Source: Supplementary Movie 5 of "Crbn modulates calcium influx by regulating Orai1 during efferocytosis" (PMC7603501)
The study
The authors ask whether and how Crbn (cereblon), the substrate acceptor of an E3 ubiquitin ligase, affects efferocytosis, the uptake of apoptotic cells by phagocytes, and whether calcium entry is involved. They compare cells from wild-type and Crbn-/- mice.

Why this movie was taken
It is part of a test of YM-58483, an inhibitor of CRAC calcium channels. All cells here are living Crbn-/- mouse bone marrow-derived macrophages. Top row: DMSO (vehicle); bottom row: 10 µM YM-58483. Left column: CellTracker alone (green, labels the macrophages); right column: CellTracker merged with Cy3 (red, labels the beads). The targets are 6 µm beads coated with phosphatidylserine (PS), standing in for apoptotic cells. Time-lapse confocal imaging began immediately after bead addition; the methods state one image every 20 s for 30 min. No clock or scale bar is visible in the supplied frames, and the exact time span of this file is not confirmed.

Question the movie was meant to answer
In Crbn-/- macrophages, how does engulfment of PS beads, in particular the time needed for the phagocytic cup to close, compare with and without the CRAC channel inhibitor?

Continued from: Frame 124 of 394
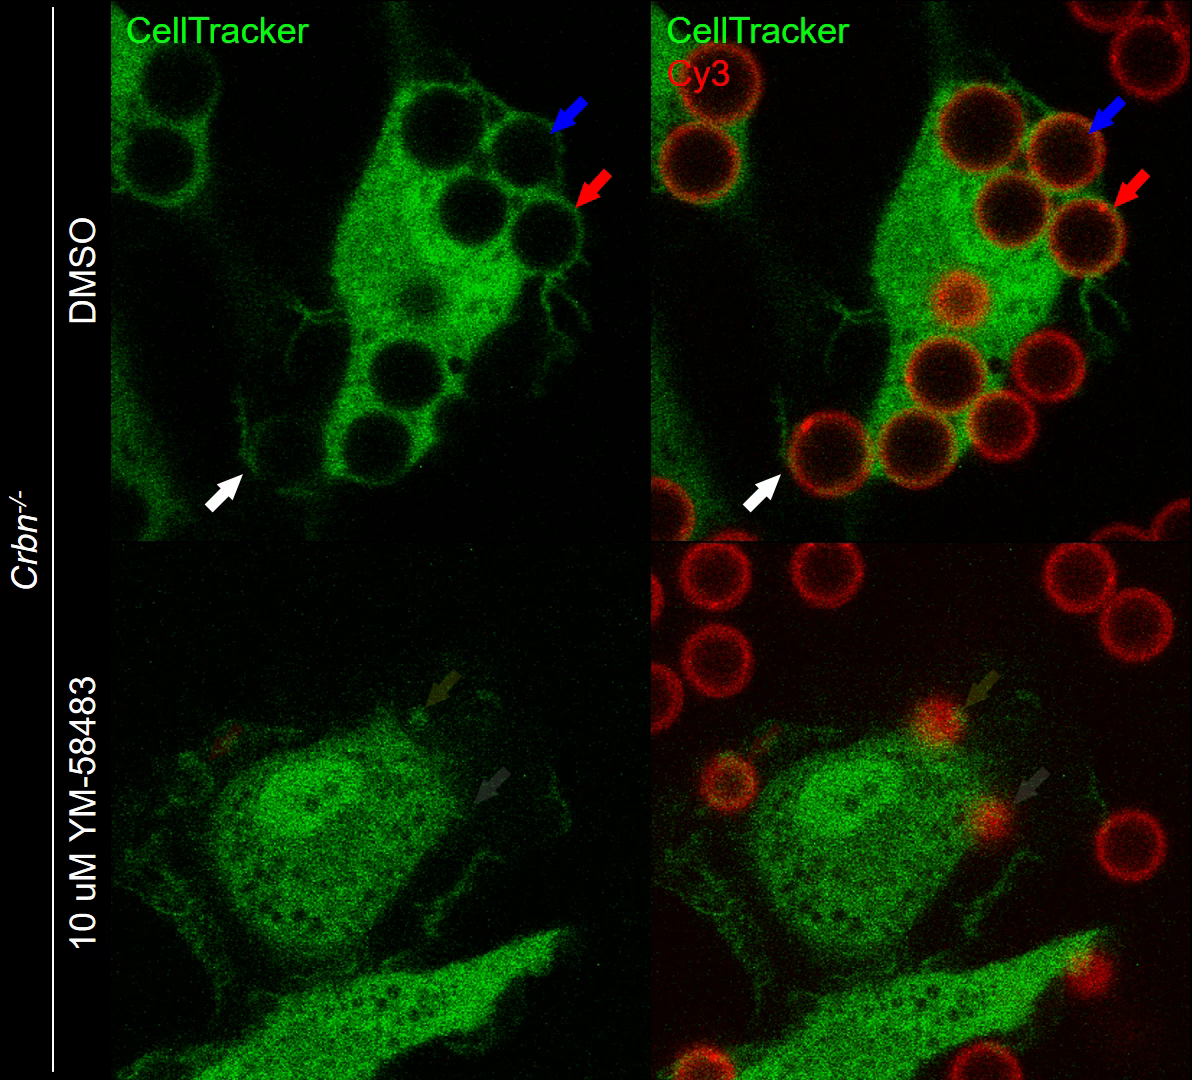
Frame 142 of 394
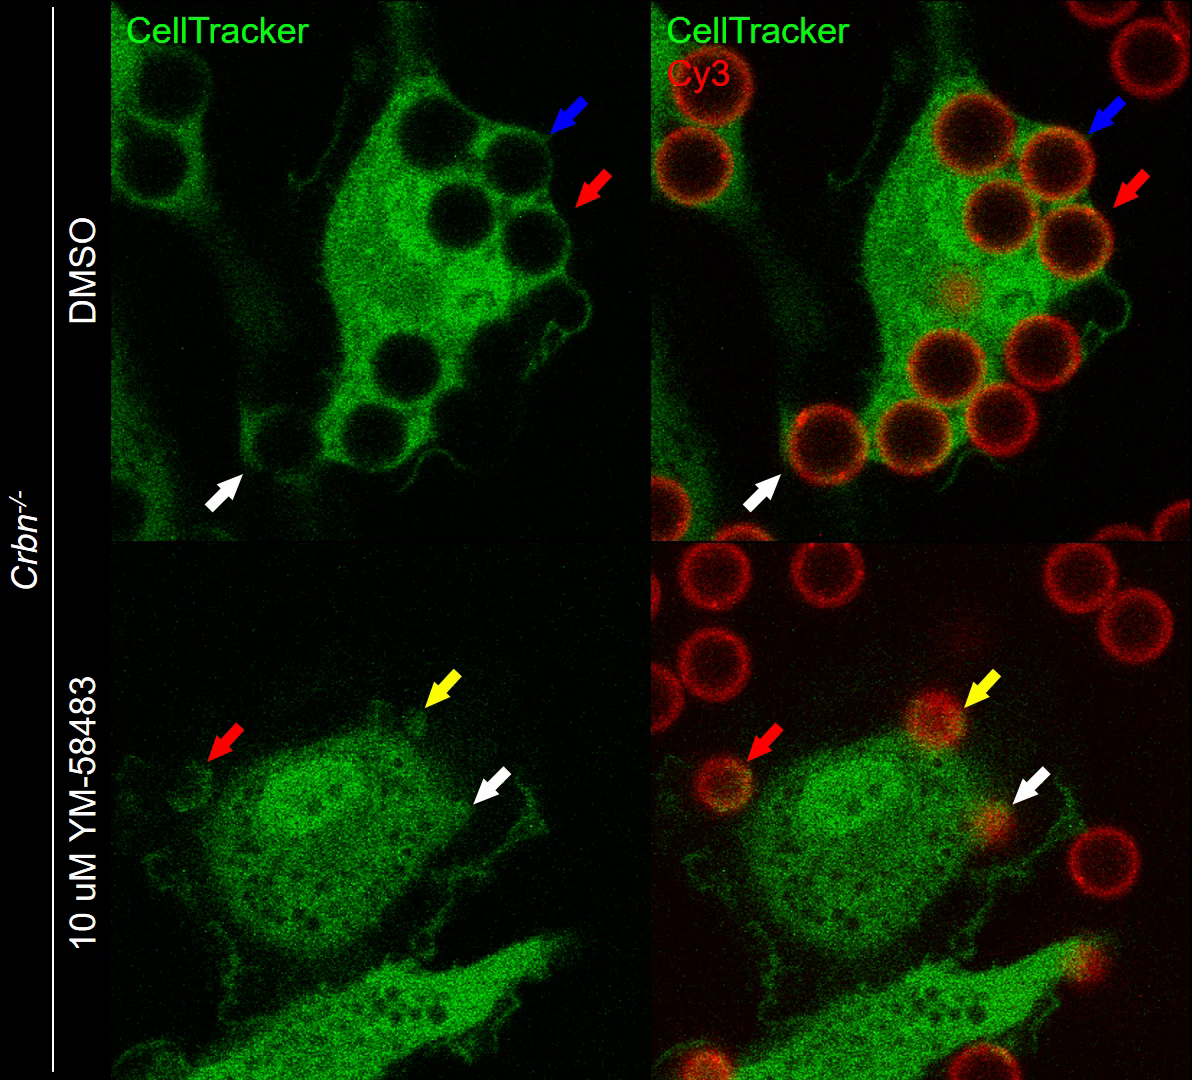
The DMSO macrophage is moving from wrapping to internalising. Its two marked upper-flank beads have shifted inward, and their thin, uneven rims have become a brighter band of cytoplasm that now forms the cell's smooth outer edge. Contraction behind the closing cup lips probably draws the beads in, although fusion above and below is still unseen. At the lower margin, the faint partial rim around the newest marked bead has thickened along its far side, so that cup is advancing. A ruffle loops out on the flank between the bead groups without enclosing a target.

In YM-58483, authors' arrows now mark three beads. CellTracker-filled folds curl around the left one, and small protrusions flank the upper one, whose Cy3 disc widens slightly while free beads hold their size, suggesting slight movement into the plane. The third only touches the flank. A free bead drifts toward a lengthening ruffle. Receptor-driven protrusion can thus reach targets with CRAC channels inhibited, but no clear void or complete cup is visible.

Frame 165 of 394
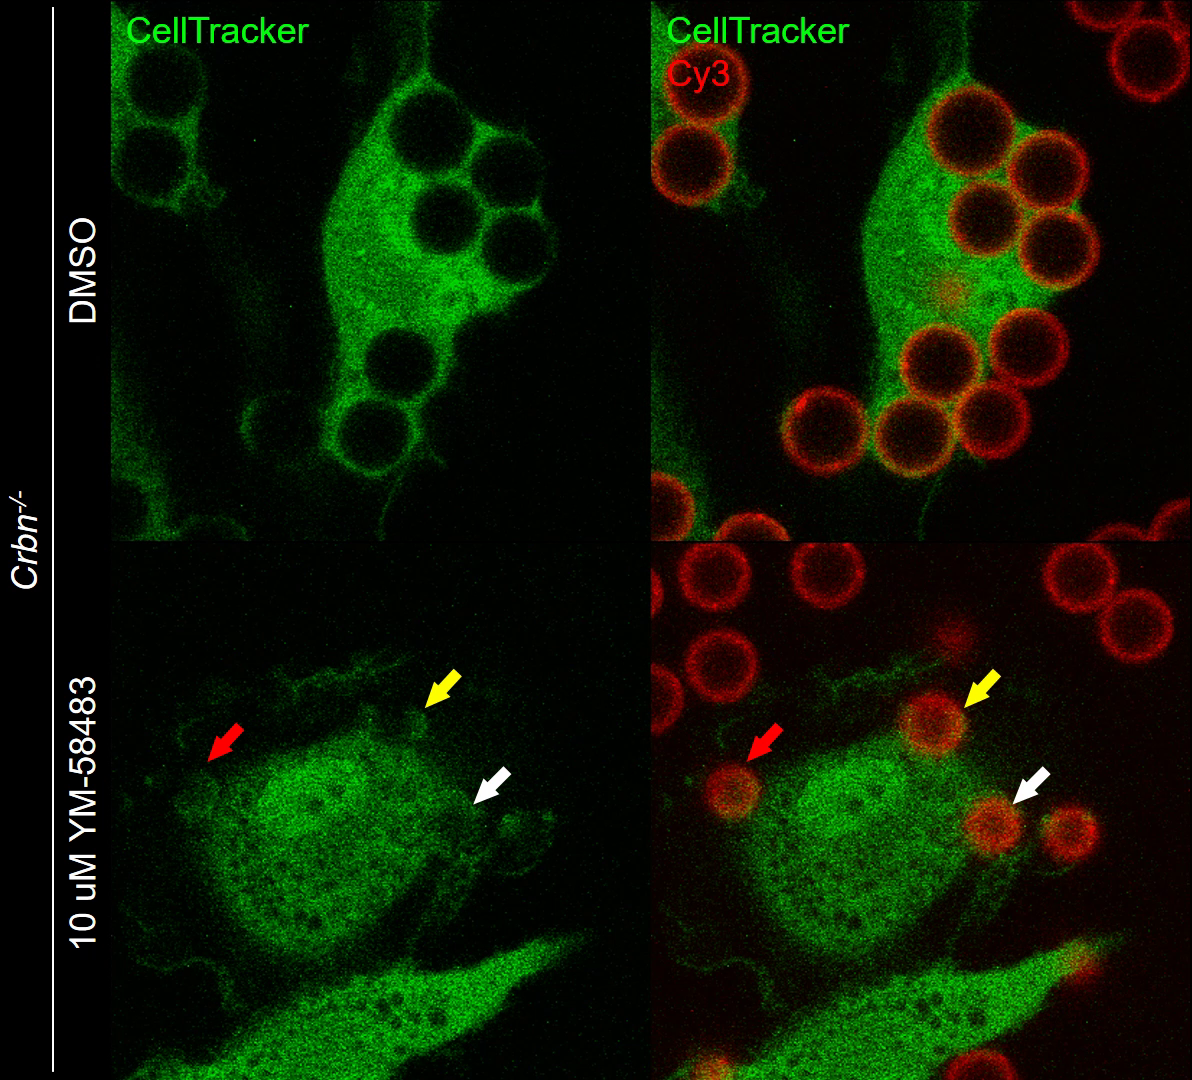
The DMSO macrophage is settling around its engulfed beads as exploratory ruffling subsides. The flank ruffle folds back and is absorbed into a smooth edge, while two beads touching that flank stay unwrapped. The upper-flank beads remain embedded, but their outer CellTracker band thins, so the earlier brightening was not lasting cytoplasmic inflow. The newest lower-margin cup also fades to a thin arc on its far side: its advance was not sustained as thickening, perhaps because the lip flattened against the bead. The last three DMSO arrows disappear about halfway through, after roughly 3 to 4 min of marking, while all those in YM-58483 persist. The authors probably score these cups as closed, although the lower-margin one is only partly rimmed in this plane and fusion remains unseen.

In YM-58483, the macrophage captures a free bead. The ruffle's tip reaches it and a thin CellTracker loop curls around it as it moves toward the cell and shrinks in section, while other free beads keep their size, suggesting it was moved out of its equatorial plane. The right-flank marked bead widens beside faint folds, and the left one moves closer. Binding and pulling therefore survive CRAC inhibition, but no marked bead sits in a clear void.

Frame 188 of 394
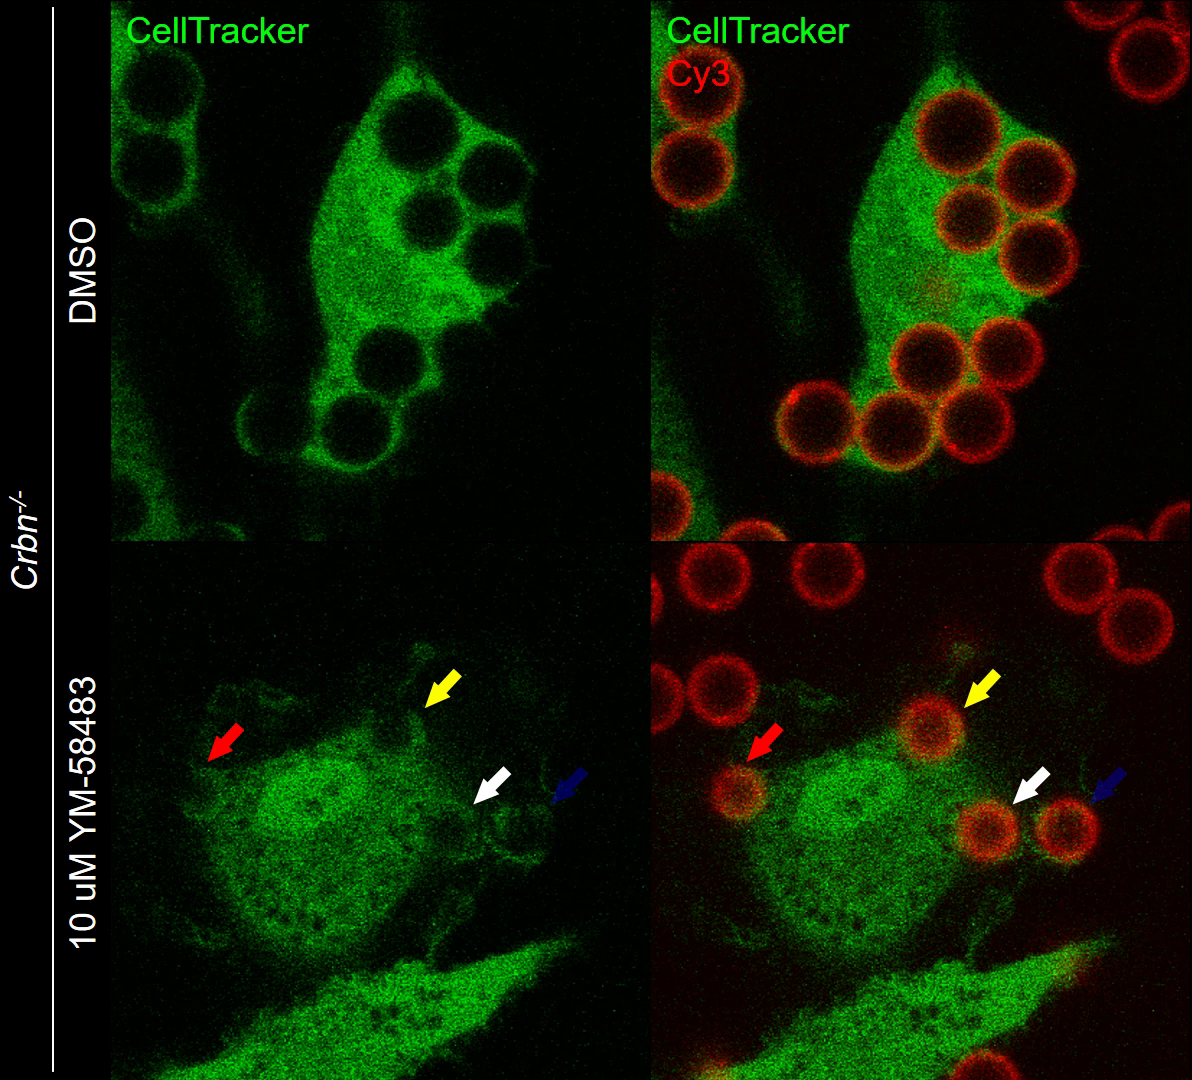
The YM-58483 macrophage is now progressing from capture to early cup formation. The newly marked captured bead widens from a disc toward a ring while free beads keep their size, so it is moving back toward its equatorial plane, and for part of the interval CellTracker-filled membrane loops around it. The right-flank bead beside it widens too, and a dim void with a thin, incomplete rim appears at its site. At the upper bead, stubby arms flank a shallow seat. Actin-driven wrapping thus still begins with CRAC channels inhibited, though no cup looks closed; the long ruffle arc meanwhile breaks into small loops.

The DMSO macrophage draws its upper-flank beads inward, and the deepest of them starts to narrow in section. The far-side rim of its newest lower-margin cup brightens again, so that lip is still working. The two lower-flank beads I called unwrapped move with the cell, so they are tethered, and cytoplasm now wedges between them. Slender ruffles sweep out below the cell and beside its upper end, then withdraw without a target, so probing has not fully ceased.

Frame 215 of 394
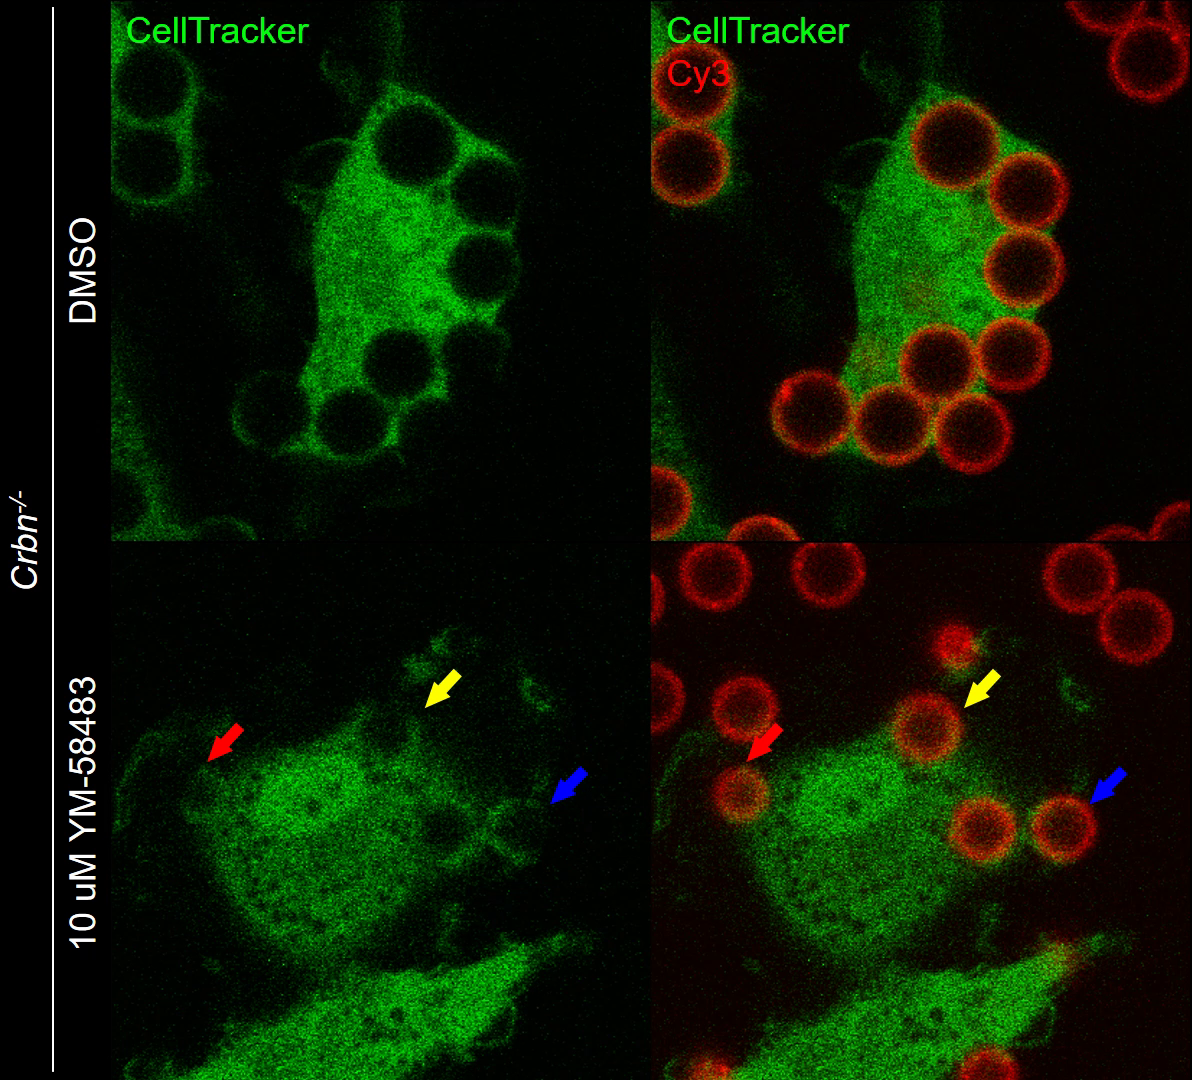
The inhibited macrophage can now build a recognisable cup: the right-flank bead sits in a clearer void bounded by cytoplasm and an outer rim, and its arrow disappears after roughly 6.5 min of marking. The authors probably score this cup as closed, so CRAC inhibition does not abolish wrapping, though fusion is unseen. At the upper bead, the arms lengthen on both sides of a deepening seat. Around the captured bead, the CellTracker loop opens into arms gripping mainly the inner side as the bead nears its equator; the lips may have withdrawn, or the earlier section near its pole looked more enclosed than the whole. A further bead enlarges in section at the tip of a CellTracker-filled protrusion, and another moves toward the left flank.

In DMSO, the deeply embedded upper-flank bead shrinks to a disc and leaves the plane while its neighbours keep their size, and cytoplasm fills its place. The cell has probably moved that phagosome in depth. One tethered lower-flank bead gains a slender open arm along part of its outer side; the other has only a seat, so the cell still probes these late contacts without wrapping them.

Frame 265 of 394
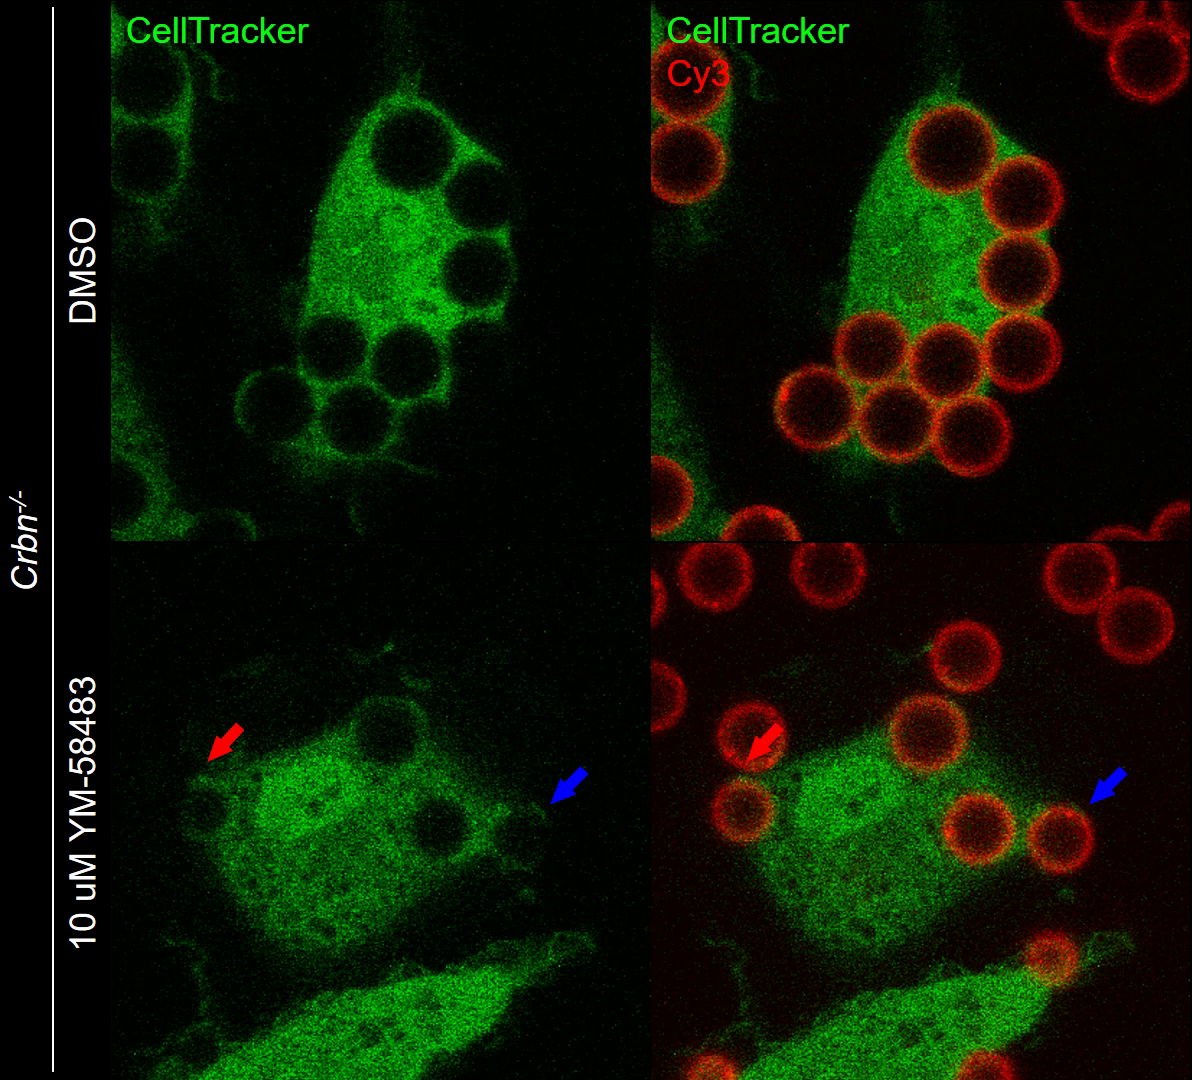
The inhibited macrophage now wraps a second marked bead: at the upper margin, the two arms lengthen around the bead as it widens, and a thin CellTracker rim encircles it. Its arrow disappears after almost 9 min of marking, so the authors probably count this cup as closed; two arrows remain. CRAC inhibition thus permits wrapping to finish, though fusion is unseen. The right-flank bead sits in a darker, larger void, as if drawn in further. The left marked bead gains a shallow void with an incomplete rim, while the captured bead's rim stays faint and uneven. The bead at the protrusion tip swings into the plane but keeps only a thin membrane strand, so that contact has not progressed.

In DMSO, a bead grows from a blur to a ring inside the lower cytoplasm, surrounded by CellTracker from the start, while its neighbours keep their size. The cell has probably brought an already internalised bead, or one captured outside this section, into the plane. The thin rim around the lower-margin bead becomes almost continuous, well after the authors stopped marking it. The open arm on the tethered lower-flank bead fades, leaving its outer side bare.

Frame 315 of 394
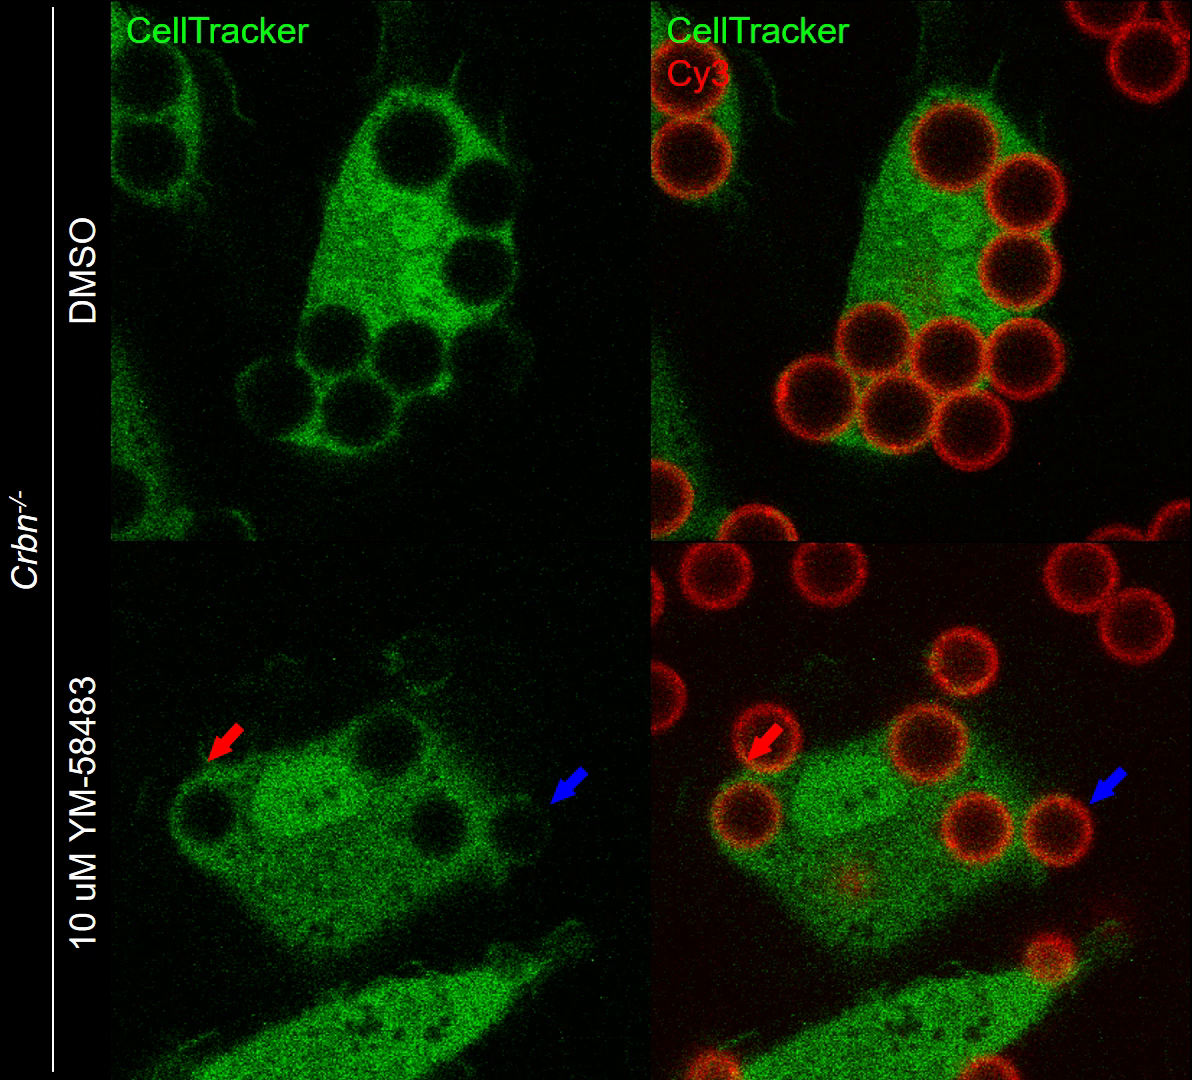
The inhibited macrophage finishes most of another wrap. For much of the interval the left marked bead has an uneven rim, then late on cytoplasm extends quickly along its outer side, leaving a clear void inside a continuous CellTracker band. Its Cy3 ring widens while free beads keep their size, so the bead has probably sunk into the cell as actin-driven lips advanced. Its arrow remains, so the authors apparently do not yet count this cup as closed, and the poles are unseen. The upper bead settles slightly deeper. The captured right-flank bead keeps only a faint outer rim, so cups on one cell progress unevenly. A thin loop also curls around the bead beyond the upper margin, and a blurred Cy3 patch emerges in the cytoplasm, probably a bead above or below the plane.

In DMSO, engulfed beads stay embedded. The lower-margin bead's outer rim thins unevenly, while the upper tethered flank bead regains a faint loop, so that lip is still probing.

